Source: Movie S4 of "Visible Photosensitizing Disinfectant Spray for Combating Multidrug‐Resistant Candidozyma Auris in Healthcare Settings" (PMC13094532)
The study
The authors made TB, a positively charged photosensitizer with a boronic acid group meant to bind polysaccharides, which generates reactive oxygen species under visible light. They test it on the yeast Candidozyma auris, as free cells and as biofilms.

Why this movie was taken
It is one of four conditions (PBS or TB, each in the dark or in white light) used to study cell movement and surface adhesion. This one is TB plus white light. Cells in Spider medium were placed in a confocal dish pretreated with FBS, given TB (2 µM according to the methods) for 15 min at 37°C, lit at 80 mW cm-2 for 20 min, mixed, and filmed at once for 5 min. Single panel, grey transmitted-light-like image; no fluorescent marker is described. Individual cells were tracked with the NIS-Elements tracking plug-in; the coloured outlines appear to be its overlay, and their colours are not explained. Scale bar 10 µm. No clock is printed and the frame interval is not given.

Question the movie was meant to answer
How do the cells behave on the dish surface after this treatment, and how much, if at all, does each change position?

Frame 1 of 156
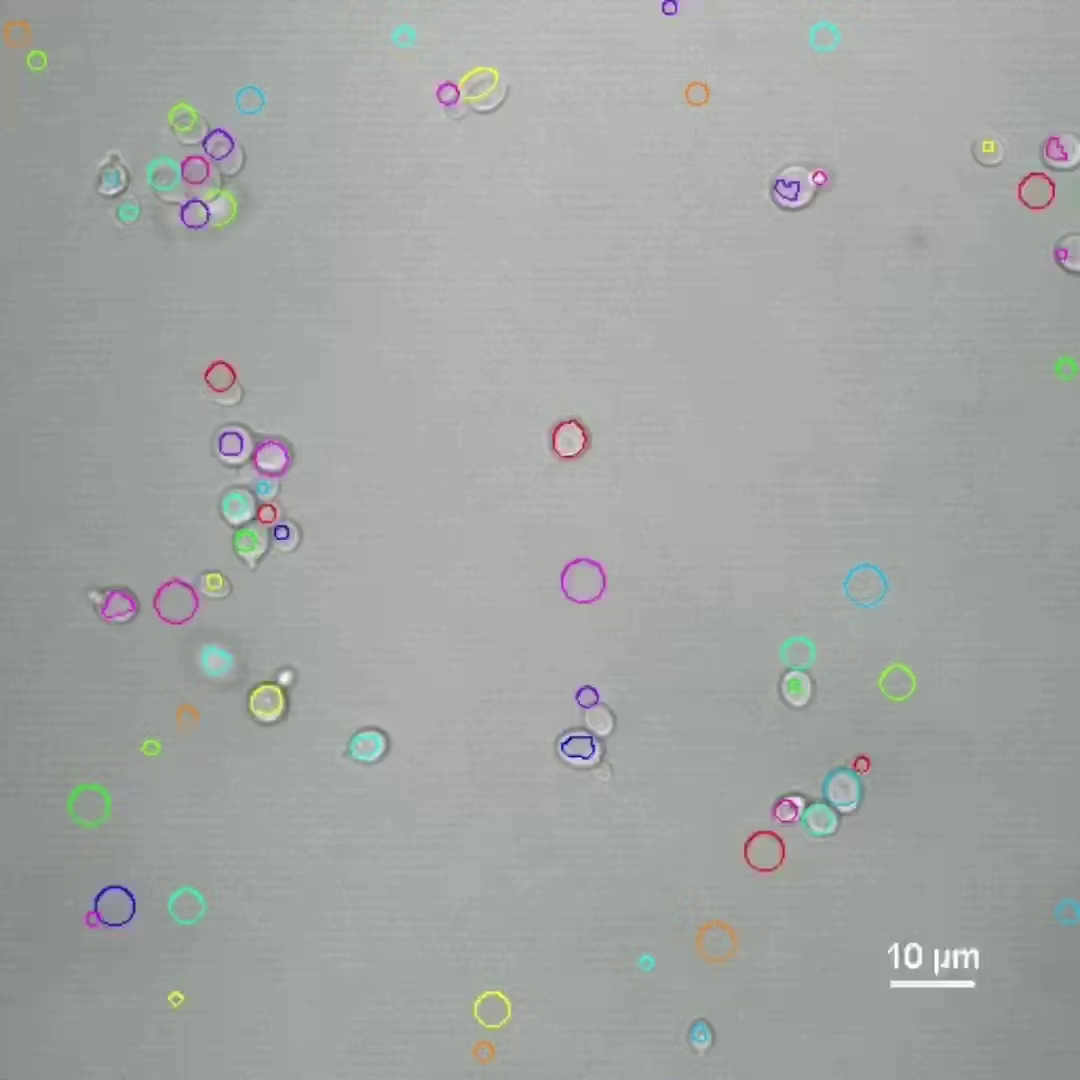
These are *Candidozyma auris* yeast cells, settled on or near a serum-coated dish surface. The species has no flagella and does not crawl, so any displacement must come from Brownian motion, fluid flow, settling or detachment. In other work, wall adhesins such as Scf1 and Als4112 help hold *C. auris* to surfaces (PMC13203962). A free cell of this size would wander several micrometres in five minutes, whereas a firmly attached one would only jiggle.

TB is designed to bind the polysaccharide-rich wall, its positive charge probably helping, and to make reactive oxygen species in light. Oxidative damage to wall proteins and membrane could weaken adhesion, so the experiment asks whether cells stay anchored after treatment.

The treatment is already over. The population is all yeast-form, with ovoid cells about 3–5 µm long, single, in mother–bud pairs or in small clusters. Several carry small or pointed buds, showing that they had entered division, probably before illumination, but not that they are still alive. Cell outlines remain intact, with no obvious bursting, which does not rule out death. Most cells share a focal plane near the glass, but the blurred cell beside the large budded cell and a hazy body or pair under the upper cluster probably lie above or below it. Many tracking rings enclose no cell, so I will judge movement from the cells themselves.

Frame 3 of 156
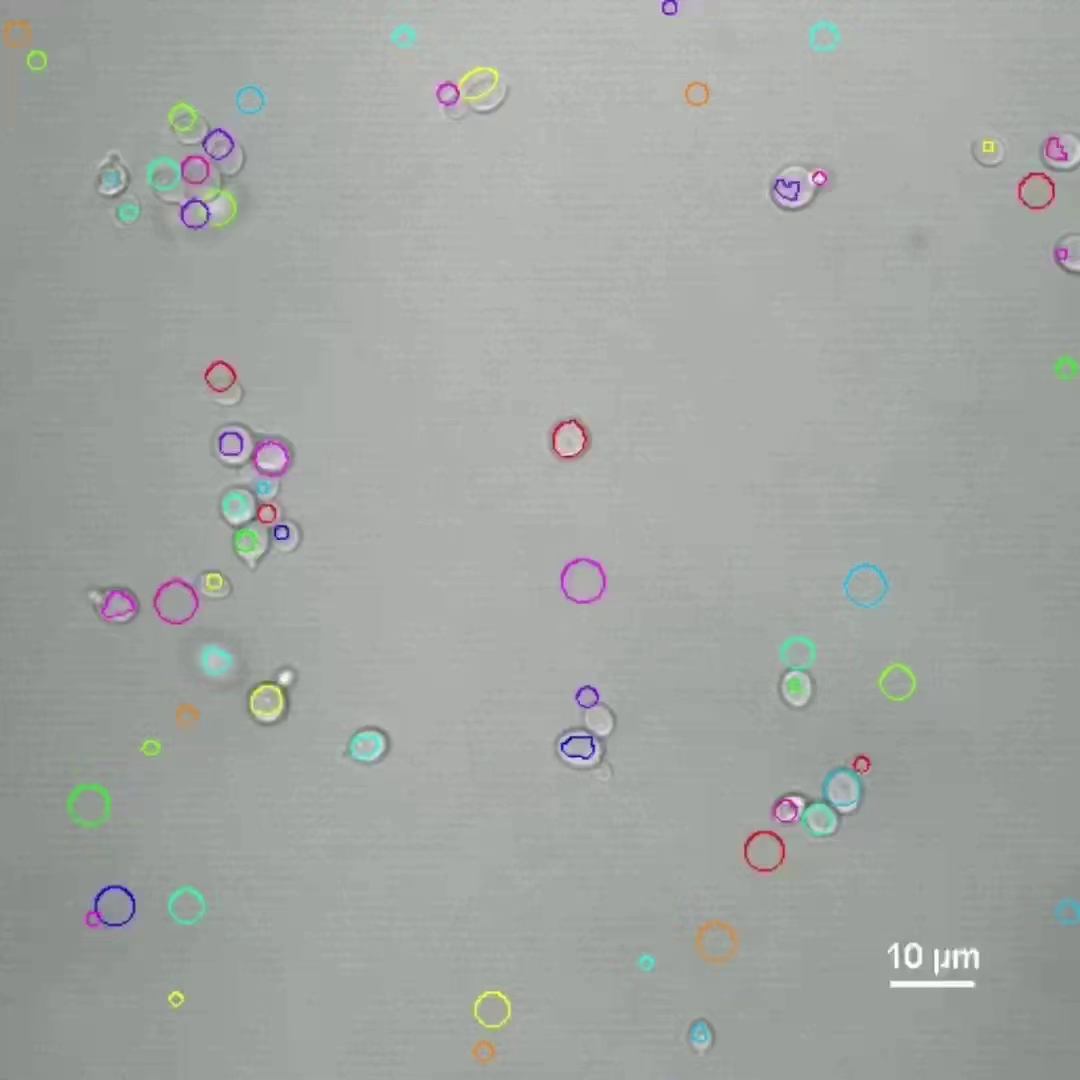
The yeast show no change over these first frames, and that says nothing about attachment: even the blurred cell and the hazy body under the upper cluster, which should be free to drift, keep exactly the same place and blur. A free cell of this size near glass should wander roughly half a micrometre to a micrometre in the four seconds or so that three frames would cover if the movie spans five minutes evenly. Perfect stillness of every cell, attached or not, therefore points to one image shown three times, so the first real test of who is held comes with the next new image.

Immobility would in any case say nothing about viability, since a dead yeast with an intact wall can remain stuck as well as a living one.

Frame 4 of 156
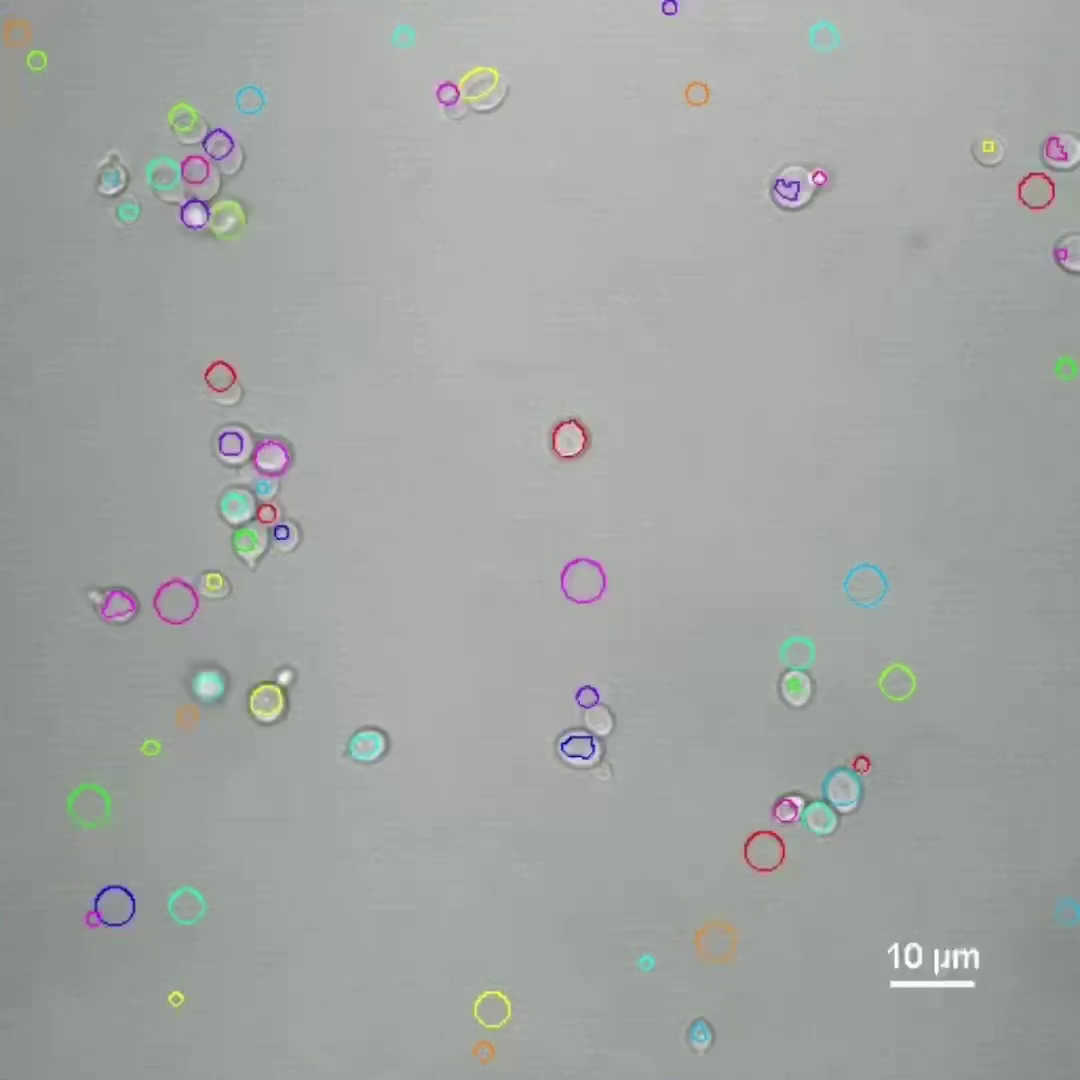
Two bodies are free of the surface. The blurred, out-of-focus cell beside the large budded cell moves about 3 µm, most of a cell length, while its neighbours stay put. Its blur suggests that it sits above the focal plane, where Brownian motion or leftover flow from mixing could carry it.

At the edge of the upper cluster, the hazy body resolves into a pair: one member shifts by about 1.5 µm and gains a wall outline, while its smaller partner comes up bright beside it. This pair is probably sinking and tilting as it reaches the cluster, rather than belonging to it from the start. The other cluster members and the budded pairs hold their places, so attachment differs from cell to cell. This movement alone cannot say whether the oxidative treatment loosened these cells or they never attached.

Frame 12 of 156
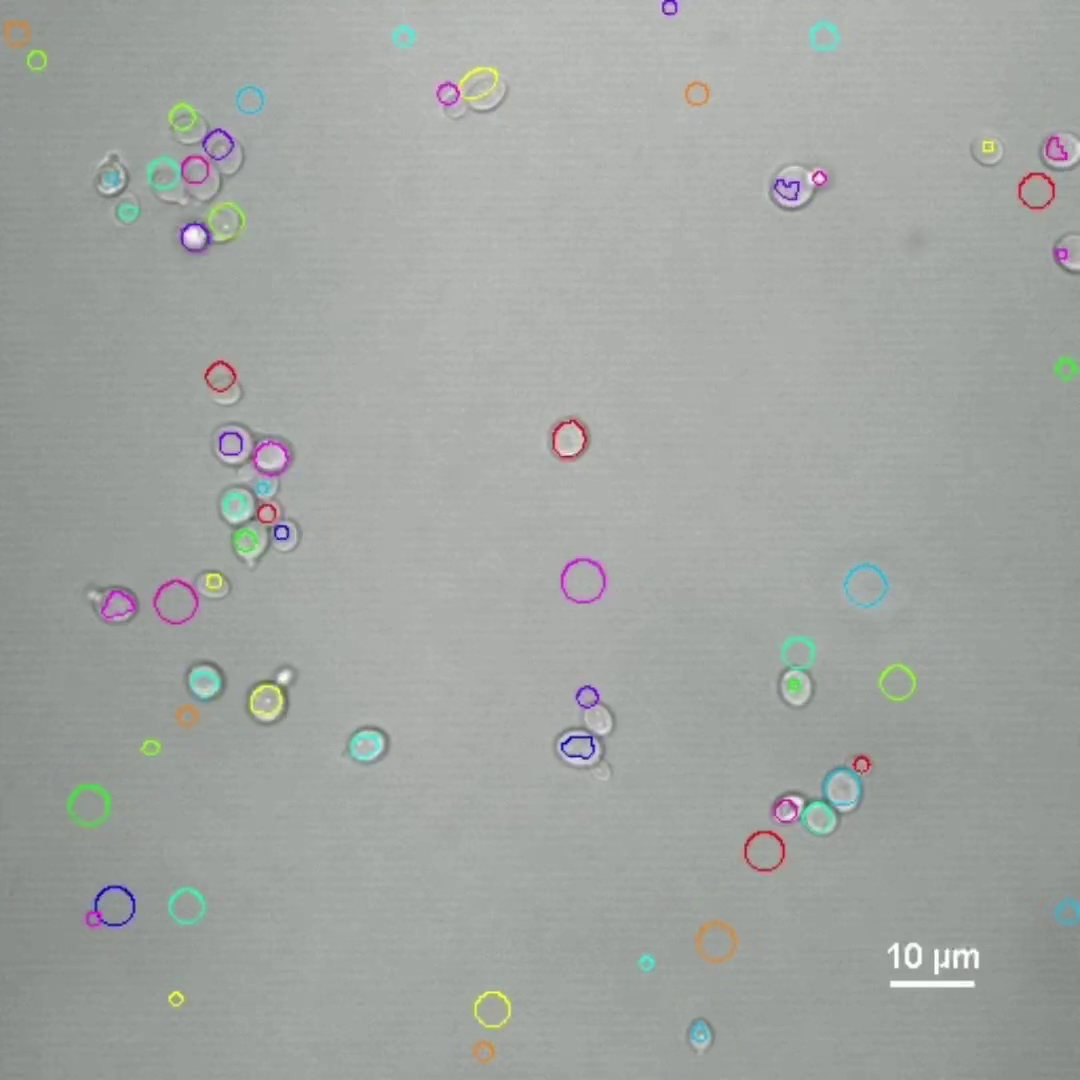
The loose yeast are now settling and swinging while the rest of the population stays anchored. The formerly blurred cell gains a crisp wall outline with barely half a micrometre of sideways shift, so it has mostly moved vertically into the focal plane. It has probably sunk toward the glass, since a yeast this size should fall several micrometres in several seconds. Whether it will stick is not yet shown.

In the upper cluster, the bright cell moves almost 3 µm away from the cells above it but keeps about the same distance from its lower neighbour, which hardly moves. It seems to pivot around that neighbour, perhaps through a wall contact or an unseparated division site, though chance proximity remains possible. Its brightness suggests that it sits at a different height.

Both changes come in one step between still images, so each real image is apparently held for about four frames, or roughly eight seconds if the movie spans five minutes. Single cells and budded pairs elsewhere stay fixed across that step, better evidence of attachment than before.

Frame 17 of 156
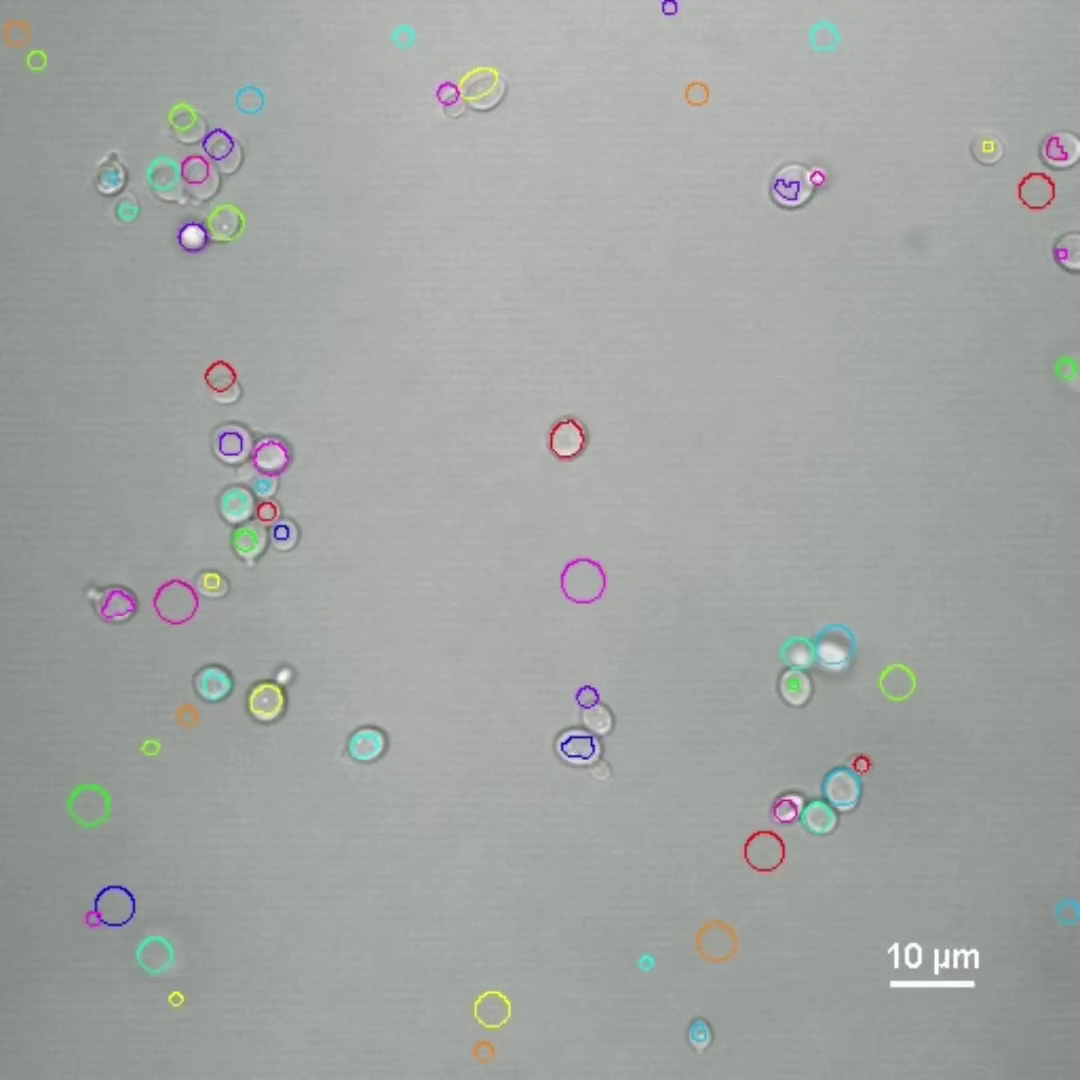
Yeast are still coming down from the medium, so part of this population is suspended rather than attached. A bright, out-of-focus cell appears beside the lone ovoid cell where none was visible before, holds through one repeated image, then moves about 3 µm toward it at the next update. A smaller bright body now lies between the two. It could be a bud or partner cell swinging into view as a pair tumbles, or a separate arrival. Gravity with Brownian motion or residual flow would explain this. Contact is possible, but adhesion is not shown.

The single cell beside the large budded cell, the one that came into focus earlier, shifts about 1 µm toward it and then stays, so it was not yet firmly anchored and may now be caught. Most other cells still hold their places, and the pivoting cluster cell has nearly stopped.

Some empty rings evidently mark tracks before their cells become visible, so ring jumps are not cell movement.

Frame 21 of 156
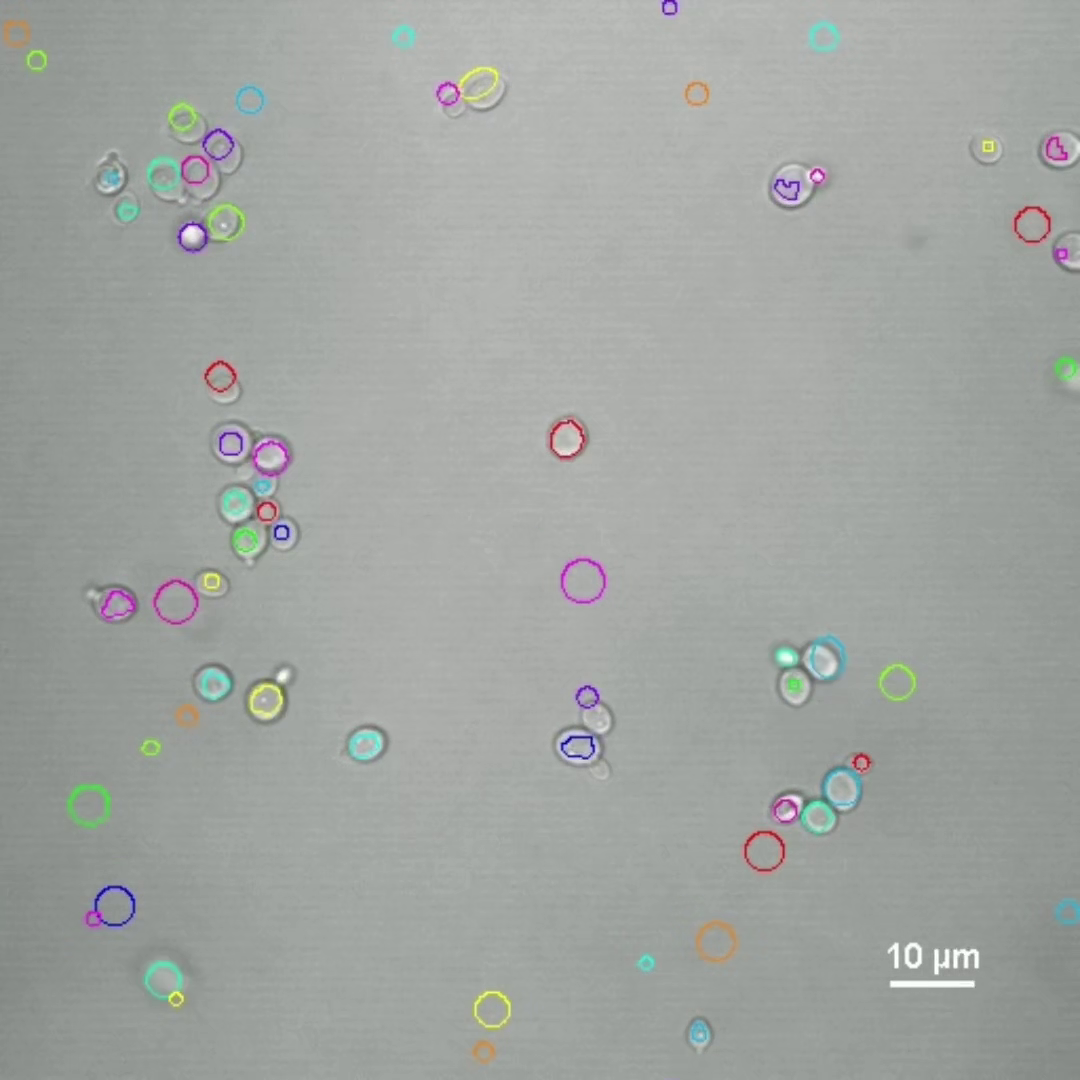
The newly arrived yeast is settling toward the glass beside the lone ovoid cell. It gains a clearer wall outline and moves about 1.5–2 µm further toward that neighbour. The small bright body shifts about the same distance in broadly the same direction, so the two keep nearly the same spacing. That favours a mother and bud, or a still-joined pair, descending and turning together over my alternative of two separate arrivals. The pair now lies close against the ovoid cell, which has not moved, but lasting adhesion is not shown.

A second suspended cell, faint and far from the clusters until now, travels about 3 µm and becomes more visible while still blurred, so it is probably sinking too. Both moves come in one step after repeated images.

Nearly all the in-focus cells hold position, including the earlier pivoting cell and the single cell beside the large budded one, which supports their having been caught. The mobile cells here are therefore late settlers, and no settled cell is seen detaching.

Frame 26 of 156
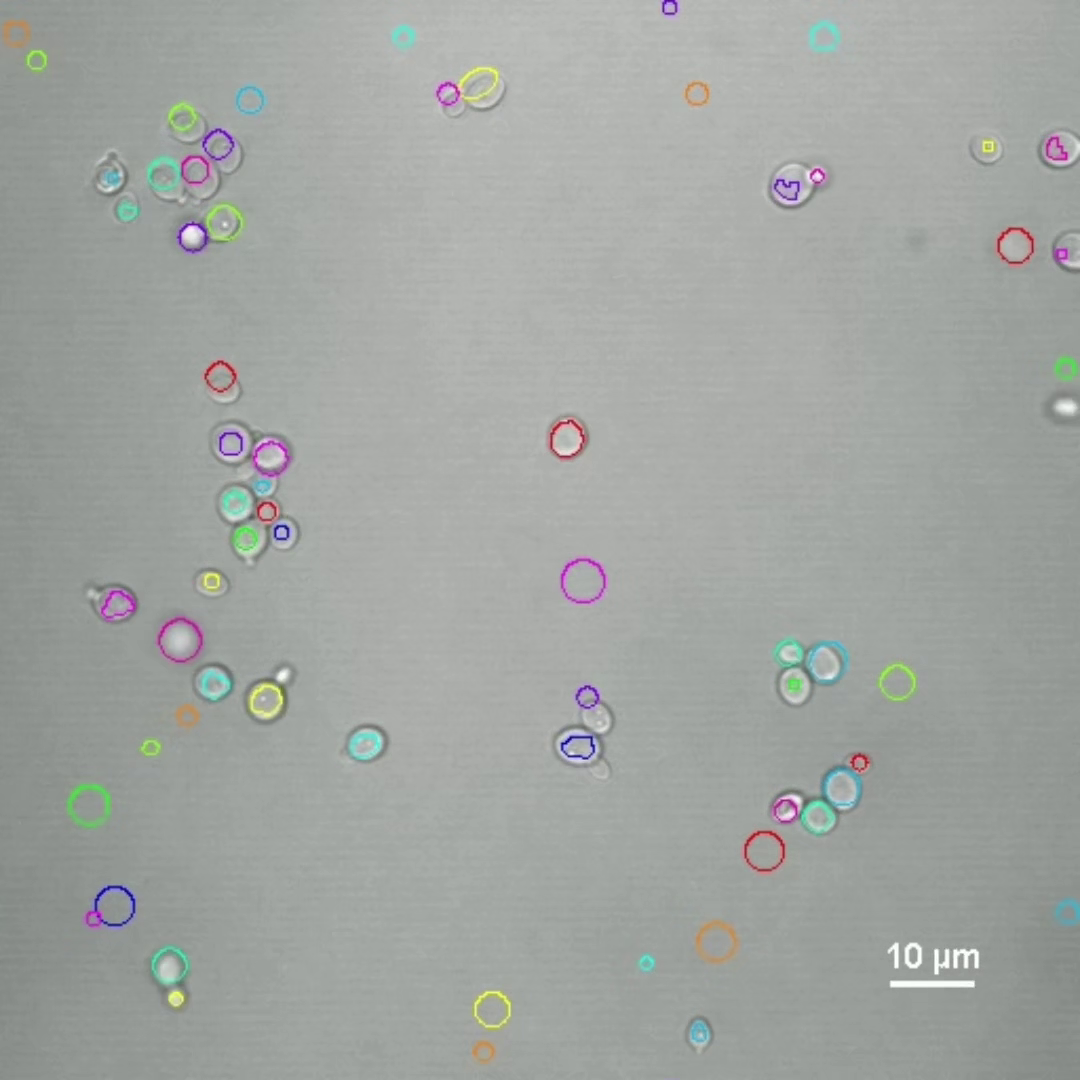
Suspended yeast keep coming down onto a surface whose earlier occupants stay put. The pair beside the lone ovoid cell shifts only about half a micrometre, and its small bright member dims and gains a wall outline, so it has probably reached the focal plane of its partner. Their unchanged spacing further supports a joined pair, and the much smaller step suggests that contact with the glass or the neighbour now limits their motion.

The isolated faint yeast moves about 2 µm and sharpens, while a small bright body appears beside it, probably its bud or a joined partner turning into view. A new blurred, rounded cell appears near the pointed-budded cell, where only a vague shadow lay before, consistent with settling from above. At the field edge, a bright body lies about 4 µm from where one was before, likely the same unattached cell.

Intact settling cells cannot show whether TB and light impaired adhesion; no anchored cell visibly lets go.

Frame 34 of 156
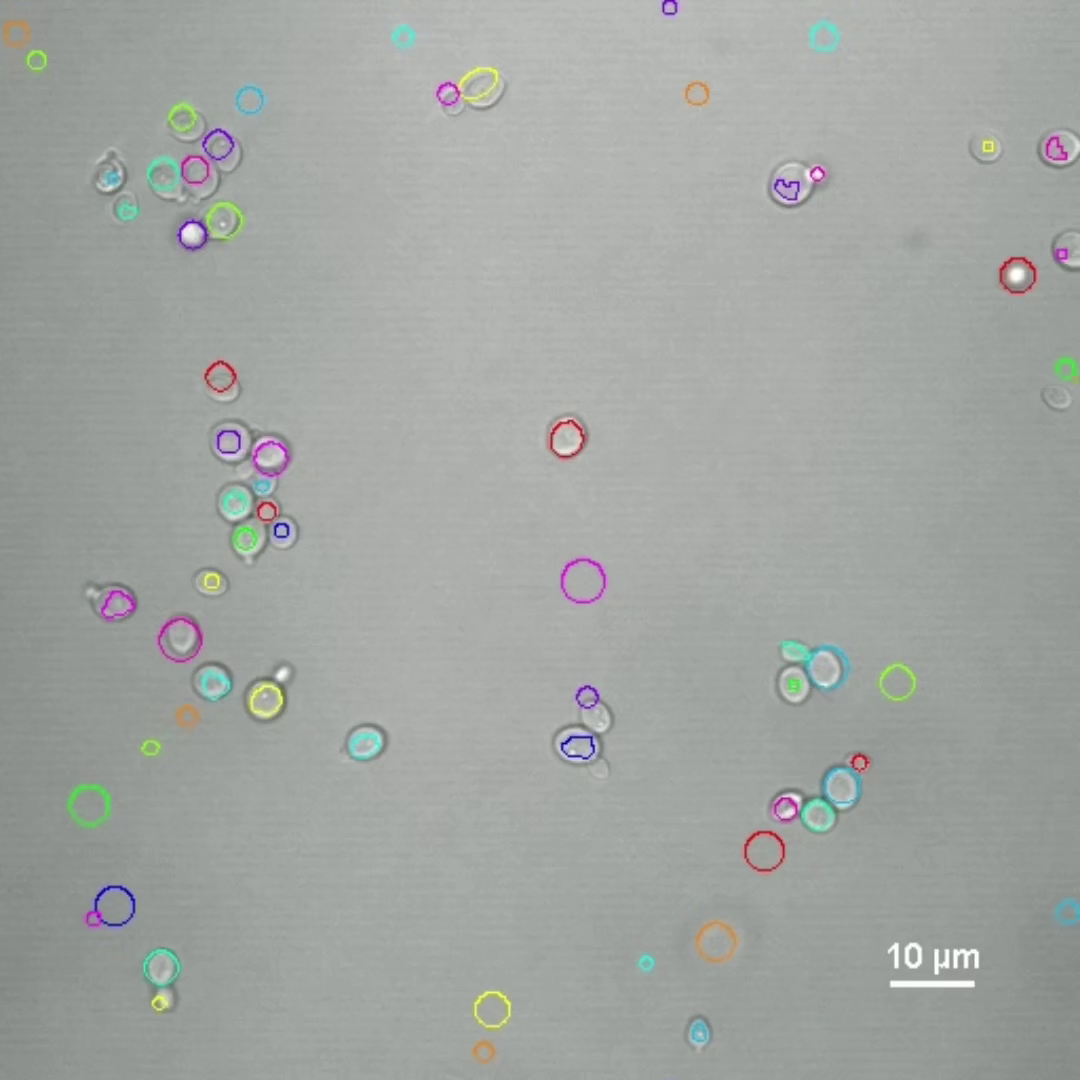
More suspended yeast complete their descent. The blurred cell near the pointed-budded cell sharpens into an ovoid outline almost directly below where it hung, confirming that it was settling. The body at the field edge shifts about 1 µm and also comes into focus. A new bright, still defocused cell appears nearby and then moves roughly 1.5 µm, so it is probably unattached and near the glass.

The isolated yeast shifts about 1 µm while its small companion dims, gains a wall outline and stays alongside, supporting a mother and bud turning together.

In the three-cell group that the lone ovoid cell now makes with its newly landed pair, the small member of the pair changes from rounded to elongated in profile, and its larger partner shifts about half a micrometre. A yeast wall would hardly deform this quickly, so the small cell has probably tilted in place. The new arrivals are therefore still pivoting on landing, while the ovoid cell, there from the start, does not move. Most other cells stay put, and none visibly leaves the surface.

